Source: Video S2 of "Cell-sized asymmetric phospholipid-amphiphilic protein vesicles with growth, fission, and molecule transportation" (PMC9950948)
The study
The authors make cell-sized artificial vesicles by the droplet transfer method, prepared with phospholipid (DOPC) for the outer leaflet and oleosin, an amphiphilic plant protein, for the inner leaflet. They test the properties of these vesicles as simple cell models. No living cells are filmed.

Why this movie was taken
It is part of a set in which lysophosphatidylcholine (lyso-PC) micelles are added to the solution outside the vesicles, at different micelle doses and oleosin amounts. Here the vesicle was made with 3.92 μg oleosin and the final lyso-PC concentration is 15 μM, the low dose. Red is resorufin, a dye loaded in the inner solution. Green is TopFluor lyso-PC, a fluorescent tracer mixed into the micelles, which reports where lyso-PC is. Single-panel confocal time-lapse, 60× oil lens. Scale bar 10 µm. The frame interval is not stated and no clock is visible in the first and last frames.

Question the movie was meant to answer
What, if anything, happens to the vesicle's outline, size, contents and membrane signal over time after low-dose micelles are added?

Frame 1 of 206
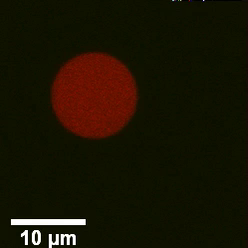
This vesicle is a stripped-down cell model: an aqueous core of resorufin solution enclosed by an asymmetric membrane, DOPC in the outer leaflet and oleosin in the inner one. In plant seeds, oleosin coats oil bodies, burying a long hydrophobic hairpin in the lipid while its amphiphilic arms lie at the water surface; here it probably packs its hydrophobic part against the DOPC tails. The experiment challenges this shell from outside with lyso-PC, a single-tailed, cone-shaped lipid. In ordinary phospholipid bilayers, lyso-PC leaves micelles, inserts first into the outer leaflet and crosses slowly, so it can expand that leaflet, favour outward curvature, or at high dose open pores and dissolve the membrane. At 15 μM the open question is whether this hybrid membrane absorbs the lipid, reshapes, leaks or stays unchanged.

At the start the membrane is sealed to the dye: resorufin fills the lumen evenly, with a sharp drop to the dark medium. The vesicle is round and about 11.5 μm across, with no buds or folds, so its membrane shows no obvious excess area at this focal plane. TopFluor lyso-PC forms no detectable rim, so little has inserted so far, either because micelles have not yet arrived or because uptake is still below detection.

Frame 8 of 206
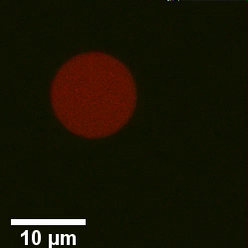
The membrane holds its shape and area while the resorufin inside steadily loses some of its signal. The dimming progresses over these frames and is even from centre to edge, which fits photobleaching: a dye this small crosses the lumen quickly, so it stays well mixed as it bleaches. A slow leak would look the same, because escaping dye would be diluted at once in the large outer volume, so the dark medium cannot rule it out. Resorufin is mostly a small anion near neutral pH, but its protonated form can cross bilayers, so leakage need not mean lyso-PC pores. A large, lasting rupture is unlikely, since it would probably empty the lumen abruptly.

The vesicle remains round at about 11.5 μm, without buds or shrinkage, and TopFluor lyso-PC still marks no clear rim. Lyso-PC has therefore not yet visibly loaded or remodelled this membrane, and the fading cannot be credited to it.

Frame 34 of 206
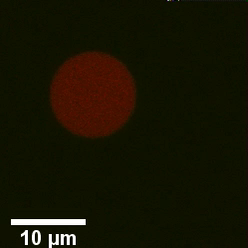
The vesicle keeps its volume and area while resorufin continues to fade smoothly and evenly, to about two thirds of its starting signal, and the loss is now slowing. The outline is still a circle about 11.5 μm across, so no large net water flow, membrane loss or budding is evident at this focal plane. The dimming shows no sudden step, which argues against a rupture or large lasting pore opening here. Bleaching remains the simplest explanation, with slow dye escape still possible.

The membrane is probably starting to take up lyso-PC. A very faint TopFluor signal now borders the lumen on every side; it is barely above noise in one frame but persists when neighbouring frames are averaged, and it was absent at the start. Because resorufin dims over the same frames, part of this could be easier detection, so I hold it as likely rather than certain. If real, it reflects a little lyso-PC entering the outer DOPC leaflet and spreading around it. That amount would add too little area to change the outline measurably, so uptake and deformation need not appear together.

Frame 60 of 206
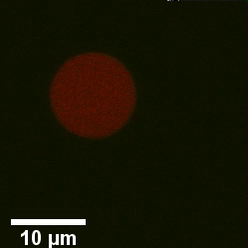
The vesicle stays in a quiet state, keeping its dye, volume and round outline (still about 11.5 μm across). Resorufin has stopped dimming and remains evenly spread and well above the outside medium. This levelling weakens the slow-leak explanation: through a membrane of constant permeability, dye would keep draining toward the very low outside concentration. It fits light-driven loss better if that loss is now balanced by recovery, for example if a photoreduced, non-fluorescent form is being reoxidised, though this movie cannot test that.

The membrane keeps gaining a little TopFluor lyso-PC. Averaged over neighbouring frames, the faint ring is slightly stronger than before and present on all sides, while the resorufin beneath it no longer changes, so fading dye cannot explain the gain. Uptake is therefore slow but probably real: small amounts of lyso-PC enter the outer DOPC leaflet and spread around it, still far too little to bend or open the membrane visibly.

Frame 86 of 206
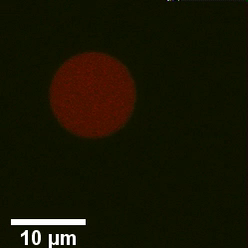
The vesicle keeps its volume and shape, staying round at about 11.5 μm, and holds its resorufin evenly with no further loss; the signal has even edged up by about 2%. A leak into the nearly dye-free medium could not do that, so the membrane remains a working barrier to this dye, which again speaks against lasting lyso-PC pores.

Lyso-PC uptake continues slowly. The faint TopFluor ring, averaged over frames, is still strengthening on all sides, though it remains weak in any single image. The smooth outline limits how much lipid this can be. With the enclosed volume fixed, a sphere has the least possible area, so substantial lyso-PC added to the outer DOPC leaflet should appear as undulations, buds or tubes rather than as a larger circle. None is visible at this focal plane. A small gain could be hidden in fluctuations below the resolution, taken up as lower membrane tension, or shed as tiny buds: in POPC vesicles, budding of 20–30 nm daughters begins at only about 2 mol% lyso-PC in the outer leaflet (PMC10598287).

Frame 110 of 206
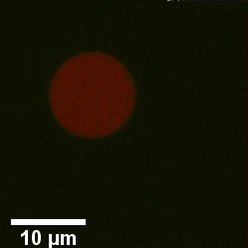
The vesicle remains a round compartment about 11.5 μm across, with no bud, tube or step in size, while its membrane goes on loading lyso-PC. Averaged over frames, the TopFluor ring is complete and about three times as strong as at frame 34, whereas the diameter has not changed, so a focus shift is an unlikely cause. Lyso-PC has therefore been reaching this vesicle for most of the recording so far.

Resorufin stays evenly spread and has crept up by about 5% since frame 86. Dye cannot enter from a medium that contains almost none, so this is a change in fluorescence, not in content, and it fits slow recovery of dimmed dye behind an intact membrane.

The lack of bending is informative about the dose. Long-chain lyso-PCs generally form micelles above a few micromolar, so at 15 μM both free molecules and micelles could supply the outer leaflet. Supply or insertion is slow, and the uptake is still below what this membrane can absorb without visible bending. Oleosin anchored in the inner leaflet might also stiffen the shell, but this single condition cannot test that.

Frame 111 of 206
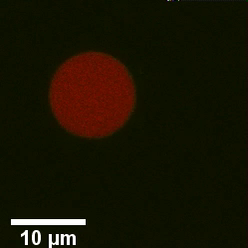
The vesicle keeps its size and shape, but its resorufin signal jumps by about a third, evenly across the lumen, in a single frame. The core cannot have gained dye from the medium, which is nearly dye-free, or concentrated it by losing water, since the vesicle is still a circle about 11.5 μm across. The dye therefore became more fluorescent or was recorded more efficiently. A pause in illumination could have let dimmed resorufin recover, but a change in laser power or detector gain would look much the same.

The TopFluor ring on the membrane also steps up, by roughly 30%. Extra lyso-PC accumulating during a pause would do this; so would a common increase in brightness, so the step alone does not measure uptake. Lyso-PC was already on the membrane before the jump, because the ring had been building slowly, so the jump is not the first contact with micelles. If the dye really recovered, at least part of the earlier fading was reversible dimming rather than leakage. No bud, fold or leak accompanies the step.

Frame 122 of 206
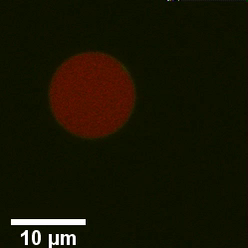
The vesicle's resorufin fades again right after its jump, evenly and without a step, while the compartment stays round at about 11.5 μm. It has already lost most of the gain and is returning toward its level before the jump. That favours dye that partly recovered during a pause and is again driven into a dim state by light, since a brighter recording setting should not bring it back to the old level. The photochemistry is a guess; a new leak is not needed, though slow dye escape cannot be excluded.

The membrane now carries a faint, complete TopFluor lyso-PC ring, and on one arc a spot about twice as bright, some 2 μm long, seen repeatedly since just after the jump. In a fluid DOPC leaflet, inserted lipid would usually spread around a vesicle this small within seconds to tens of seconds, which explains the ring but not the spot. The spot could be a micelle or small aggregate touching the surface, or a place where membrane is folded against itself so that several labelled layers overlap. It creeps along the edge, and no bud or bulge forms there.

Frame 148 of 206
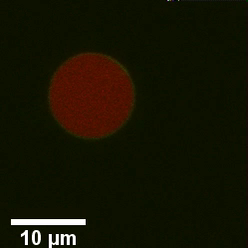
The vesicle membrane is loading lyso-PC faster. The TopFluor ring, nearly steady after the jump, begins to climb over the last few frames and is now about 1.7 times its level at frame 122, on all sides. Resorufin changes too little over this interval to account for that. Lipid is therefore entering the outer DOPC leaflet and spreading over the whole surface.

The bright arc brightens in step with the ring, staying about twice as bright, and lengthens briefly. It slides along the edge in one direction and then back, so it is not fixed in place. Its extra signal lies slightly to the lumen side of the ring, and it scales with the membrane label. Both fit a small inward fold with overlapping membrane layers better than micelles stuck to the outer surface, although the offset is near the resolution limit and a mobile lipid-rich domain or adhering cluster remains possible. Rotation of the whole vesicle could also carry it.

The vesicle stays round at about 11.4 μm, with no outward bud, and resorufin holds steady and even after its early fading. The uptake so far neither bends the whole outline nor causes abrupt leakage.

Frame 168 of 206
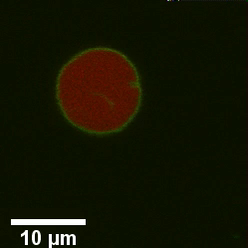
The vesicle takes up lyso-PC quickly and begins folding membrane into its lumen. The TopFluor ring strengthens about threefold over this interval and evenly on all sides. Wisps of labelled material drift past in the medium and may be micelle aggregates supplying it. The inward folding starts at the arc that was bright before: small labelled ticks point into the lumen there within a few frames, then short branched threads, and by now a notch at the rim and a longer curved thread lie inside the dye. The thread is probably a tube or fold joined to the surface out of plane. The earlier bright arc was thus probably already a fold.

The outline is slightly flattened but still about 11.3 μm across, so the added area is being stored inside, perhaps helped by slight water loss. Resorufin stays even with no abrupt drop, so the membrane bends without gross rupture.

Outer-leaflet insertion alone would favour outward bending, and lyso-PC barely crosses phospholipid bilayers over hours (PMC10598287), although this oleosin leaflet may differ. Other work shows inward tubes in deflated vesicles whose membrane prefers inward curvature (PMC6081385), so oleosin, solution asymmetry or water loss may set the direction here. The movie cannot separate these.

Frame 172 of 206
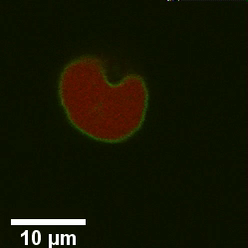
The vesicle has turned its inward bending into a whole-body shape change, becoming cup-shaped, like a stomatocyte. It is nearly round at first; then one side flattens, and within a single frame that side sinks into a smooth pocket about 3 µm deep. The pocket opens to the medium and excludes resorufin. TopFluor lyso-PC lines it continuously, with no clear enrichment over the rest of the rim, so the fold probably reflects a leaflet imbalance across the whole membrane rather than a local lyso-PC patch.

The small notch seen before disappears and the internal thread shortens and fades. Both may have been reabsorbed, releasing stored membrane into the pocket, or have moved out of plane.

A cup needs more area relative to volume than a sphere does. Inserted lyso-PC could supply area and water loss could lower volume, but one optical section cannot apportion them. Resorufin stays even without an abrupt drop, so no gross rupture accompanies this rapid bending, although a brief pore remains possible.

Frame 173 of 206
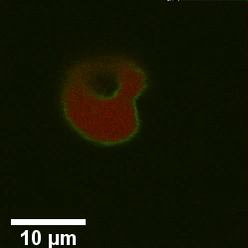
The vesicle keeps folding inward and reshapes again within one frame. In this section the open pocket now looks like a round, resorufin-free cavity about 4 µm across, surrounded by dye, while a second, shallower concavity (just over 1 µm deep) indents the neighbouring side. The simple single-cup description therefore no longer fits.

The pocket has probably not pinched off. Its far wall and the dye beyond are blurred and dim, as expected if the vesicle has tilted and its thin lip slopes through the optical plane, putting the mouth above or below it. Narrowing of the neck could also contribute; a sealed internal vesicle would need the cavity to stay closed and move independently.

Two inward bends support a membrane-wide imbalance and excess area, though tilting may have exposed an existing second fold. TopFluor lyso-PC lines both concavities. Resorufin remains bright where the lumen is thick, so the local dimming does not indicate leakage.

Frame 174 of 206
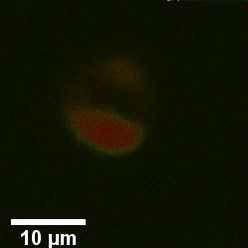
The vesicle is still strongly deformed and has turned or reshaped again within one frame, so this section now cuts mainly through one thick lobe. That lobe is a dye-filled lens about 10 µm long and 5 µm thick, edged by TopFluor lyso-PC on both its convex outer side and its flatter, slightly concave inner side. Beyond a broad resorufin-poor gap lies a dim, blurred patch, probably another part of the cup's lip out of focus. A faint haze skirts one side of the gap, so the parts are probably still joined; fission cannot be excluded from one section.

The round cavity and side concavity seem to have merged into this gap. That favours an open pocket seen at different tilts over a sealed internal vesicle, though further opening of the fold would look similar.

The smaller dye-filled area need not mean lost volume. Resorufin in the lobe is as bright as before, so the membrane has folded without dumping its contents.

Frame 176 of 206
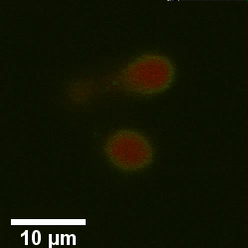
The vesicle has opened out of its folded shape into at least two dye-filled lobes, probably arms of one branched or bent body. The lobes first appear as blurred sections facing each other across the gap, then sharpen, round up and move apart. Each is now about 5 to 6 µm wide and fully rimmed by TopFluor lyso-PC. They span about 15 µm, more than the original 11.5 µm sphere, so tilting a compact cup, as I suggested earlier, cannot be the whole explanation.

One lobe tapers into a hazy bridge toward a third, dim body, so those two are probably connected out of plane. No link to the other lobe is visible, so division is possible but unproven. The two bright lobes also look too small to hold the original volume, so much of it probably lies elsewhere, unless some was lost.

Outward arms fit excess outer-leaflet area from lyso-PC better than a lasting inward-bending preference. Resorufin stays bright in both lobes, so the membrane remains sealed.

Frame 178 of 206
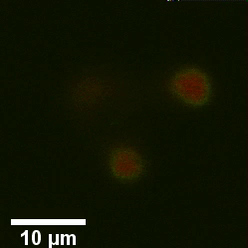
The vesicle keeps spreading into separate rounded lobes. The two bright ones move apart from about 11 to 14 µm between centres, and the outer edges now span about 18 µm. Most of this comes from one lobe, which travels roughly 3 µm per frame. The haze between that lobe and the third, dim body weakens but does not disappear: a faint band still runs from one to the other, and a weaker one reaches toward the second lobe, while no signal lies directly between the two bright lobes. The lobes may therefore be arms of a branched body whose centre lies out of plane, although blur from a large body just outside the focus would look similar. Fission is not shown.

Rounding into lobes on thin necks is a known outcome in phospholipid vesicles when the outer leaflet has excess area, and probably applies here. Separate daughter vesicles drifting independently remain possible.

The second lobe is sharp and 5.6 µm wide at first, then only about 4 µm, dimmer and blurred. It probably moved partly out of the plane rather than leaked, since the first lobe keeps bright resorufin inside its TopFluor lyso-PC rim.

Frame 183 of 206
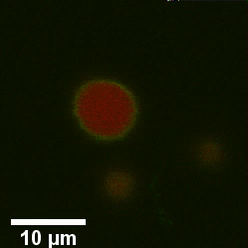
The vesicle has become a set of round, unequal bodies: one large sphere with two smaller lobes near it. The dim third body proves to be the large one, which snaps into focus in the last frame as a sphere about 8 µm across, filled with bright, even resorufin. The smaller lobes blur as it sharpens, so their dimming reflects focus rather than leakage.

A hazy band between the large body and the more distant lobe persists until the frame before, then drops nearly to background. Either a neck or arm retracted or broke out of plane in that step, or the haze was blur from the large body itself; no neck is seen to break.

The large body holds much of the contents I could not place earlier. With this section and small lobes of about 5.5 µm, the three account for most of the original membrane area but only a little over half its volume. This is a lower limit, since the section may miss the equator and other bodies may be out of plane; some volume may also have been lost through brief pores that resealed.

The more distant lobe travels about 9 µm while staying 13 to 17 µm from the large body, so either a thin tether or free drift is possible. TopFluor lyso-PC rims the large sphere continuously. Faint labelled specks drifting away are probably micelle aggregates or shed membrane.

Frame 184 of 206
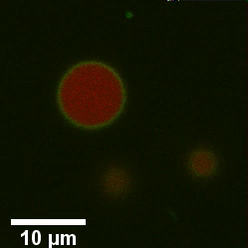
The large body is a taut, sealed sphere, and it is moving away from both smaller ones. It shifts about 2.8 µm, and its centre-to-centre distance grows from roughly 10 to 12 µm to one small body and from 15 to 17.5 µm to the other. The three move differently, no neck shows and the haze between the large sphere and the distant body is now at background over most of its length. Complete fission with free drift or flow is now more likely, although a thin tether out of plane remains possible.

The large sphere now measures about 8.8 µm, probably because the section lies nearer its equator rather than because it swelled, since its TopFluor lyso-PC rim is also thinner and sharper. With two small spheres of about 5.5 µm, the visible bodies then hold about two thirds of the original volume and slightly more than its area. Any further body out of plane would raise both, so this does not prove that volume was lost. A membrane carrying extra lyso-PC can enclose the same contents in several smaller spheres only because it has more area. Resorufin remains even and bright. A labelled speck about 1 µm wide, without visible dye, is probably a micelle aggregate or shed membrane.

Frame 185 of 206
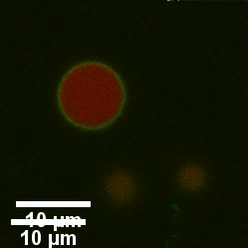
The three bodies now behave as independent, sealed compartments. The large sphere stays in place at about 9 µm across, while the more distant small body moves about 2.4 µm and the nearer one about 1 µm. The small bodies close on each other from roughly 12 to 9.5 µm, so a shared drift cannot explain all of the motion. This supports complete fission, although the distant body stays about 17.5 µm from the large sphere, so a slack or thin out-of-plane tether is not excluded. Diffusion would probably take tens of seconds to carry a body this size that far; faster motion would imply local flow. A second scale bar appears here, possibly marking a clip join, so the speed is uncertain.

The large sphere keeps its even resorufin and continuous TopFluor lyso-PC rim, showing no new leak or bending. Irregular labelled specks near the distant body contain no visible dye and are probably micelle aggregates or membrane fragments.

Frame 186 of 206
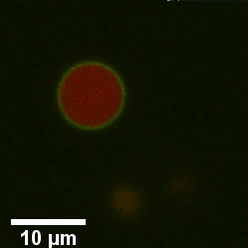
The small bodies keep drifting while the large sphere stays put, as expected of separated vesicles. The nearer one moves about 1.9 µm, taking it from roughly 13 to almost 15 µm from the large sphere. The distant one moves about 1.7 µm in another direction, and the two small bodies close from 9.5 to about 7.7 µm. Only a tether that lengthens freely would allow this, so complete fission is favoured, though not proven.

The distant body has almost vanished, most likely by moving out of the focal plane. Its resorufin and TopFluor lyso-PC dim together into a broad blur, whereas a leak should empty the dye and leave a labelled membrane. The large sphere keeps its brightness, so bleaching or a gain change does not explain the loss; bursting out of view cannot be excluded.

The large sphere remains about 9 µm across, evenly dye-filled and continuously rimmed, so its membrane still seals without new bending.

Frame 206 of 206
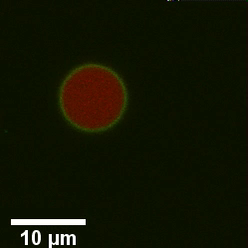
The shape change has ended in separation: the large sphere stays taut and nearly stationary while the small bodies drift away. The nearer one goes from about 15 to 20 µm from it, then leaves the field. The distant one stays a faint blur, then sharpens into two dye-filled, TopFluor-labelled bodies about 4 to 5 µm apart. They move off together and leave the field, so they are probably a dumbbell still joined by a neck, or two touching vesicles. There were thus at least four dye-filled bodies, not three. Their return to brightness argues against the bursting I left open, and my volume estimate was too low by whatever the extra body holds. The large sphere is not visibly pulled after any of them, so fission is the best reading, though no neck was seen to break.

A hollow, TopFluor lyso-PC-labelled ring about 1.4 µm wide passes close to the large sphere without visible resorufin, and later a speck about 1 µm wide passes that does contain dye. The ring is probably a tiny vesicle with medium inside, so it may contain shed DOPC or oleosin; the speck is probably a tiny daughter that kept its contents.

The large sphere remains about 8.8 µm across, continuously rimmed and evenly dye-filled. At this low dose, the vesicle took up lipid, deformed and probably divided, without dissolving or emptying its main compartment.

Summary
The vesicle is a resorufin-filled core sealed by a membrane with DOPC outside and oleosin inside. Lyso-PC entering from outside can add membrane area and unbalance the leaflets. Times are frame numbers, as no interval is given.

From frames 1 to 110 the vesicle stays round, about 11.5 μm across. Resorufin fades evenly by about a third, levels off by frame 40 and then creeps up, which fits reversible dimming by light rather than a leak. A very faint, complete TopFluor lyso-PC ring builds from about frame 15 onward, so slow uptake is under way long before any shape change. At frame 111 resorufin and ring both jump, probably after a pause. A brighter arc appears at about frame 113, and from about frame 145 the whole ring rises steeply. Small inward folds start at that arc by about frame 150 and grow into threads by frame 168. The membrane then bends quickly: a cup at frame 172, separate dye-filled lobes by frames 176–178. By frames 183–206 an 8.8 μm sphere remains while at least three smaller dye-filled bodies drift away, two of them as a pair. Fission is the likely ending, because the bodies move apart independently, but no neck was seen to break.

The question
The movie answers this mostly. The outline stays circular until about frame 166, folds deeply inward at frames 171–173, opens into lobes at frames 174–178, and ends as a smaller sphere at frames 183–206. The main compartment shrinks from about 11.5 to 8.8 μm, a little under half its original volume, probably because the vesicle divided. It keeps its contents: resorufin at frame 206 is even and at least as bright as at frame 110, with no gross leak, although brief escape cannot be excluded. The membrane gains TopFluor lyso-PC throughout: none at frame 1, about a tenth of the final ring at frame 110, roughly 30% at frame 148 and over 90% by frame 168. Companion movies of the same study help with cause. At 250 μM lyso-PC and the same oleosin amount, a vesicle follows the same order: ring, inner threads, a cavity, outward arms, then one large and two small spheres. With less oleosin or none, at 250 μM, the vesicles stay round to the end of their clips while their rings brighten. That suggests oleosin matters, but each is a single vesicle and none lacks lyso-PC. The true timing remains unknown without a clock.

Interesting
1. The membrane stores its new area inside before it sends lobes outward (frames 150–178). The companion vesicle shows the same reversal in focus, its inner cavity vanishing as outward arms appear, so the sequence is well supported. Why folding starts inward is a guess: lyso-PC barely crosses phospholipid bilayers (PMC10598287), so oleosin, solution asymmetry or water loss may set the direction. Fast z-stacks with a quencher of outer-leaflet TopFluor, under matched osmolarity, could test it.

2. The bright arc is probably an early inward fold. It stays about twice as bright as the ring from about frames 113 to 150, lies slightly to the lumen side and is where the threads later appear. An adhering micelle cluster is less likely but possible. A separately labelled oleosin or lipid would distinguish them, since a fold should brighten every membrane label.

3. The large sphere and the two small bodies seen at frame 184 hold about two thirds of the original volume and slightly more than its area, assuming small bodies of 5.5 μm. The pair revealed at frames 194–198 shows that bodies were out of plane, so volume loss need not be real. Confidence is low; volume imaging with large, photostable dyes, inside and outside, would test it.

